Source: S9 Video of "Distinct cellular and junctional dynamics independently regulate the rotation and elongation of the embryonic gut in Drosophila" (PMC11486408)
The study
The authors ask how the epithelial tube of the embryonic hindgut changes shape, using live imaging of normal and genetically altered embryos, drug treatment of cultured hindguts, and computer models. One factor they test is myosin II activity.

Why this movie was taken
It is the control for a drug experiment in organ culture. The most posterior part of a wild-type late-stage 12 embryo, mainly hindgut, was dissected out and cultured under a coverslip with DMSO only; the matching sample received Y-27632, which blocks the myosin II activator Rho kinase. Green is myr-GFP (cell membranes) and magenta is RedStinger (nuclei), both expressed in the hindgut epithelium with Gal4-UAS. Single panel, confocal, anterior at the top. Frames are 5 min apart, with a printed clock from 0 to 120 min. No scale bar is shown.

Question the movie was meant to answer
What happens to the shape and position of the hindgut tube and its cells over two hours outside the embryo, without the inhibitor?

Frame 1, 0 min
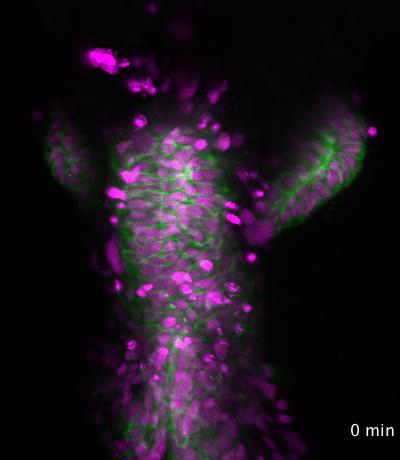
The hindgut is a single-layered epithelial tube of ectodermal origin, with apical surfaces facing the lumen and basal surfaces outward. In intact embryos, it starts out nearly bilaterally symmetric and then rotates about 90° to one side, giving the gut its left-right handedness. Earlier work links this rotation to the chirality of the epithelial cells, which depends on Myosin ID, and to cells changing shape and sliding past their neighbours. Myosin II, activated by Rho kinase, supplies junctional tension that could power such movements. This DMSO culture tests what an isolated hindgut can do with that activity intact, and so gives the baseline for Y-27632.

At 0 min the tube is a broad, almost straight column with no clear bend to either side. In its anterior half the myr-GFP outlines and RedStinger nuclei are stretched across the tube's axis, suggesting cells elongated circumferentially or columnar cells cut lengthwise. The two arms flanking the anterior end are probably Malpighian tubules; the better-focused one shows nuclei on both sides of a membrane-rich midline, presumably apical membranes around a narrow lumen. Very bright, clumped RedStinger bodies around the gut are probably dying cells or debris, some perhaps from dissection. The epithelium itself looks coherent, but one frame cannot show whether it is moving.

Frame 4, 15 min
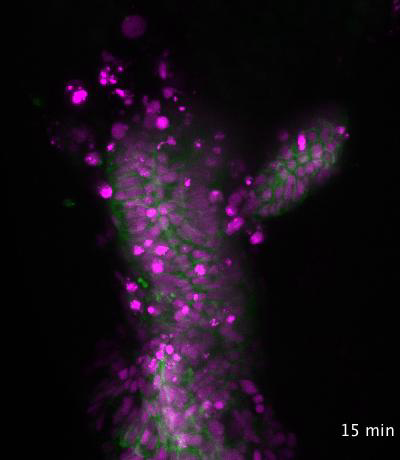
The isolated hindgut stays a coherent tube whose flank on the side away from the well-focused Malpighian tubule now slants. Most of the change comes in the first 5 min, together with a change of focal depth, and the anterior end then holds nearly still, so I would not call it rotation. The tubule moves more than the gut: it swings in toward the hindgut by nearly a third of the tube's width, closing about a third of the gap. The base carrying the tubules may be turning, or the whole anterior end may be settling under the coverslip. That tubule also changes from a section through its lumen to a mosaic of cells near its surface, and its partner fades from view, so tissue is shifting in depth.

In the anterior hindgut, two palisades of elongated cells now flank a central seam, probably apical membranes along the lumen. This favours the earlier alternative of columnar cells cut lengthwise over circumferential stretching. Because the plane has changed, cell rearrangement cannot be judged here.

The bright tissue at the posterior end starts to back away from the tube, perhaps continuing germ-band retraction. The RedStinger clumps outside the gut resolve into clusters of rounded fragments, consistent with dying cells, perhaps engulfed by hemocytes.

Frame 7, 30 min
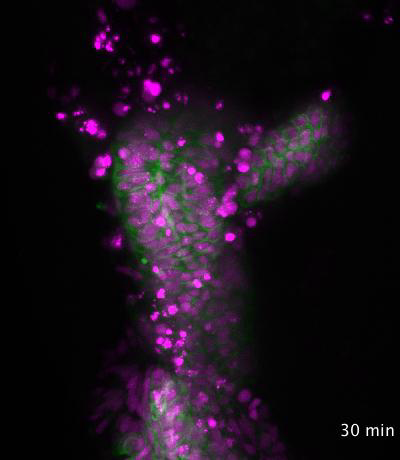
The hindgut scarcely bends or leans in this interval: its anterior end stays where it was and the middle of the tube becomes only slightly slimmer, by less than a tenth. The movement is around it. The visible Malpighian tubule keeps swinging inward and anteriorly until its near end almost touches the head, halving the remaining gap. The hindgut's anterior end, which bears the tubules, may be turning out of sight and carrying the tubule along; tilting of the explant could do the same. At the other end, the bright posterior tissue withdraws further, by about half a tube width since the start, which uncovers more of the tube and leaves a notch beside it. That is probably retraction or elongation at the posterior end and not a wall drawing inward.

In the head, the myr-GFP seam, probably the apical membranes, becomes clearer and runs obliquely. Tall cells remain in profile on the flank away from the tubule, whereas those on the tubule side change from a palisade to rounder outlines, as if cut more obliquely. The tube may therefore be rolling about its long axis, as expected of hindgut rotation, but a passive shift in depth remains possible. Individual cells cannot be followed well enough to show neighbour exchange.

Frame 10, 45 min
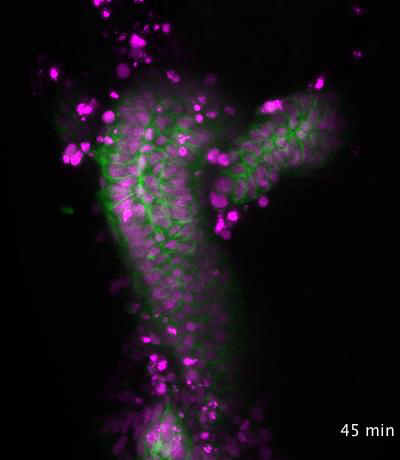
The hindgut now leans clearly: its head shifts by about a fifth of the tube's width away from the visible Malpighian tubule's side while the tissue below shows little sideways shift, so the tube looks pivoted, not simply drifting. The tubule follows by about as much, so the two do not separate. That fits the anterior hindgut carrying its tubules with it, although tilting of the whole anterior end would look the same. The flank away from the tubule becomes a long, slanting edge. The head also narrows by about a tenth and reaches further anteriorly by about a quarter of the tube's width, while the bright posterior tissue recedes. Cells sliding past one another or intercalating around the circumference could do this, with myosin II tension probably helping, but I cannot follow individual cells, and the changing depth could exaggerate the effect.

The myr-GFP seam, probably the apposed apical membranes, becomes sharper and longer. Cells on its tubule side lie again as a palisade, so both walls are cut in profile. This weakens my suggestion at 30 min of steady rolling about the long axis; a temporary change of depth or tilt explains it better. The tubule likewise returns to a section through its midline, its cells radiating from membrane-rich foci.

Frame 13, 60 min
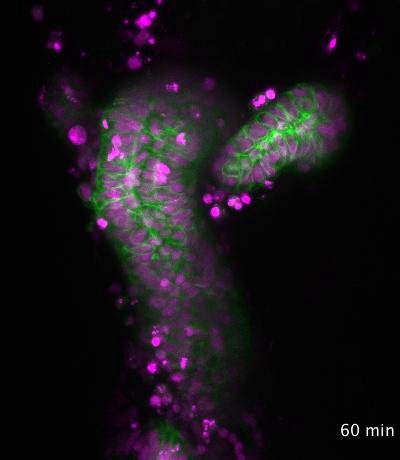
The hindgut now bends more than it leans. Its anterior end moves only slightly, and the gap to the visible Malpighian tubule stays about the same, but the flank facing away straightens above a blunt corner and the midline bows further away from the tubule. The tubule-facing flank is still almost straight, with only a faint hollow that does not yet build up. Unequal cell shortening or rearrangement on the two flanks, probably driven by actomyosin, could produce the bow. Settling or tilting could contribute, and neighbour exchange remains unresolved.

Around 55 min, myr-GFP resolves into two lines with small, round nuclei between them, blurring again by 60 min. This corrects my reading of a single seam of apposed membranes: the lines are probably apical borders of the two walls, with roof or floor cells seen end-on between them.

The tubule's near end now appears rounded and closed, probably because its junction with the gut lies outside this plane. RedStinger clumps shift several cell widths within minutes while the epithelium moves little, which fits hemocytes carrying engulfed fragments.

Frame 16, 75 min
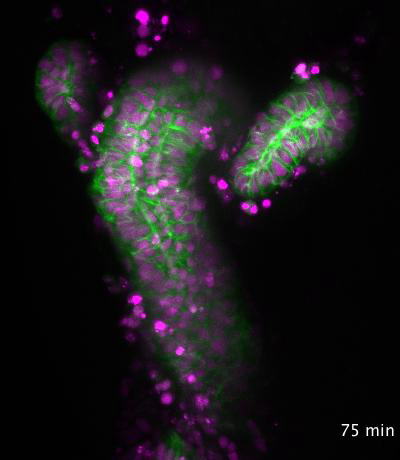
The hindgut is turning its lean into a hook. Its anterior head now angles back toward the better-focused Malpighian tubule's side, while the opposite flank forms a sharper elbow and, from 70 min, the tubule-facing flank hollows clearly, to about twice its depth at 60 min. The hollow persists in the next frames, so flicker is unlikely. Actomyosin-driven changes in cell shape or arrangement could be bending the wall. Alternatively, the tube may be rotating a bend that was already there into view: in intact embryos, rotation turns a hook that first points ventrally to one side (PMC5997448). That could explain why it first looked straight, though settling could also contribute.

The better-focused tubule, which had swung in toward the gut, now starts to move back outward, just as the hook begins. The second tubule emerges gradually into focus, with cells around a membrane-rich centre, so tissue near the anterior end is changing depth, as rotation or passive tilt would allow. Two myr-GFP lines flanking small, round nuclei are again distinct in the head, supporting the two-wall interpretation. Neighbour exchange still cannot be followed.

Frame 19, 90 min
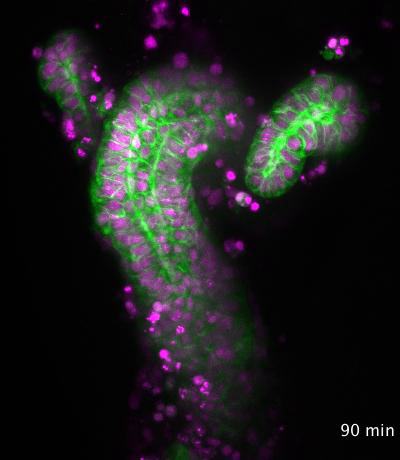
The hindgut's hook is deepening and becoming a continuous curve. Its anterior end reaches further toward the better-focused Malpighian tubule, while the flank facing that tubule hollows into a rounded crook. The outer elbow I noted at 75 min softens, so a local fold looks less likely than curvature spread along the tube. The posterior part stays in place.

The two myr-GFP lines, probably the apical borders, now run side by side through much of the tube, and the inner one turns with the hook. Both walls keep tall cells in profile, so the epithelium bends without obvious collapse of the lumen. Tissue beyond the crook sharpens from haze into distinct cells from about 80 min. This favours a pre-existing hook rotating into the plane, but bending or settling could add to it. If it is rotation, chiral cell shape change and sliding are probable causes, though neighbour exchange remains unresolved. Handedness cannot be assigned, because the viewing side is not given.

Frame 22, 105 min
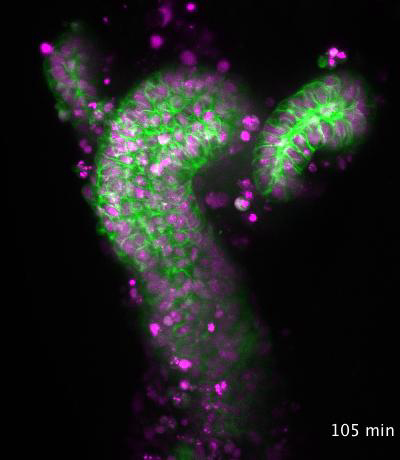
The hindgut's anterior limb, beyond the crook, is coming up into the imaging plane, so the tube now reads as a true hook. From 95 min its cells sharpen out of haze and elongated cells line the inner bend. The limb's end reaches further toward the tubule until about 100 min and then stops, and the crook hardly deepens after 95 min. More of the limb thus comes into focus than the bend tightens, which strengthens the idea that a pre-existing hook is rotating into view, although active bending may still contribute. This limb should be the end that joins the midgut, since the hook's tip is the front of the hindgut.

The plane through the main tube changes too. The two myr-GFP lines persist at 95 min, break up by 100, and give way to a mosaic of small outlines and nuclei, probably the roof or floor wall. That is not evidence of lumen closure. The better-focused tubule still shows its midline, so a uniform focus shift is unlikely, but local tilting is not.

After 95 min, a pair of bright RedStinger bodies moves from the concave edge onto the tube's face. A rolling wall could carry them, but so could a hemocyte crawling over it. Neighbour exchange remains unresolved.

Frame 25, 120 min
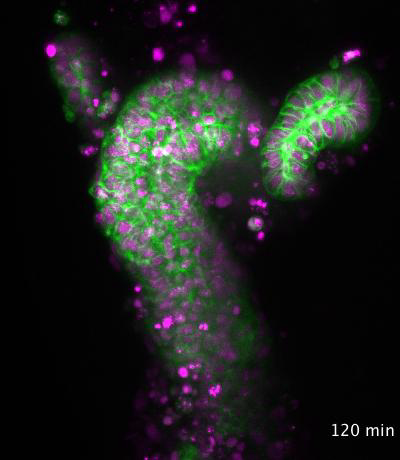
The isolated hindgut ends the two hours as a hook, and over the last 15 min its overall curvature barely increases, as if rotation or bending had largely run its course. The outer flank and crook shift slightly together with the tubule, so most of that displacement is drift.

The main local change is at the inner bend, where myr-GFP now follows a curved line from the crook into the tissue. This is probably a crease where the anterior limb meets the main tube, or the limb's basal edge coming into focus. The limb's palisade gives way to cells grouped around a membrane-rich centre, as if cut more transversely, which fits continued rolling or tilting.

The bright RedStinger pair, joined to a GFP-rich process at 110 min, then rounds up and moves anteriorly more than the tube does. This favours a crawling phagocyte over simple carriage by the wall.

The hindgut can thus change from column to hook with most of the embryo removed. That agrees with earlier work, in which 11 of 13 explanted hindguts rotated in the normal direction (PMC5997448). This movie alone cannot say whether the change needs myosin II; neighbour exchange stays unresolved.

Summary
The hindgut is a single-layered epithelial tube. In embryos its left-right rotation has been linked to chiral cell shape change and sliding, with actomyosin as a likely force source, and isolated hindguts can rotate in culture (11 of 13, PMC5997448). In culture with Rho kinase uninhibited, the tube begins as a broad, nearly straight column (0 min). Over the first 45 min the better-focused Malpighian tubule swings in toward the gut and bright posterior tissue withdraws, uncovering more of the tube. Between 30 and 45 min the head leans, narrows slightly and reaches anteriorly; the tubule follows, so the two do not separate. The midline bows by 60 min. From 70 min the tubule-facing flank hollows and the anterior end hooks toward that side while the tubule moves back out. By 90 min the hook is a continuous curve with two myr-GFP lines, probably the apical borders of opposite walls. The anterior limb comes into focus from about 95 min; after about 100 min the curvature barely increases. The epithelium stays coherent and the posterior part shifts sideways less than the anterior. A pre-existing ventral hook rotating into view explains much of this, but active bending, tilting and settling may contribute.

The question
Largely answered for tube shape, partly for cells. Without inhibitor, the isolated hindgut changes from an apparently straight column (0 min) through a lean and bow (45 to 60 min) to an anterior hook (90 and 120 min). An intact wild-type embryo shown in the same layout hooks toward the same side (S1), so rotation in the normal direction is the likeliest reading, provided both are seen from the same, probably dorsal, side. For cells, this movie shows tall epithelial cells kept in profile through 90 min and then mostly small outlines at 120 min, probably a different section rather than changed cells. It does not resolve sliding, neighbour exchange or chirality. Nuclei tracked in a DMSO-cultured hindgut (S11) suggest sliding: three columns skew from about 3° to 17–24° from the vertical in 60 min while largely keeping their order, although leaning of the whole tube may contribute. With Y-27632 the tracked columns gain no lasting skew (S12), and the tube remains a straight column at 120 min (S10). The difference fits a need for Rho kinase and hence myosin II, but rests on single example movies.

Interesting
1. The better-focused Malpighian tubule swings in toward the hindgut until about 45 min, then back out from about 65 to 75 min, as the hook forms, and changes from nearly straight (0 min) to bent (90 and 120 min). The hindgut's rotating front end may carry it, or it may have its own morphogenetic activity. Confidence is high for the swing, moderate for the shape, low for the cause. Volume imaging with and without Y-27632 would test this.

2. Clustered RedStinger bodies move independently of the epithelium, and some are associated with myr-GFP. Hemocytes may be clearing dying hindgut-lineage cells and remaining active in culture. Confidence is moderate. A hemocyte marker with a caspase reporter would test this, and hemocyte ablation would show whether clearance affects the hook.

3. Bright posterior tissue withdraws from the tube during the first 45 min. It also does so in the intact embryo (S1) and under Y-27632 (S10), where no hook appears. Posterior retraction is therefore probably separate from hook formation. Confidence is moderate. Marking the posterior epidermis and rectum and measuring tube length in three dimensions would decide.

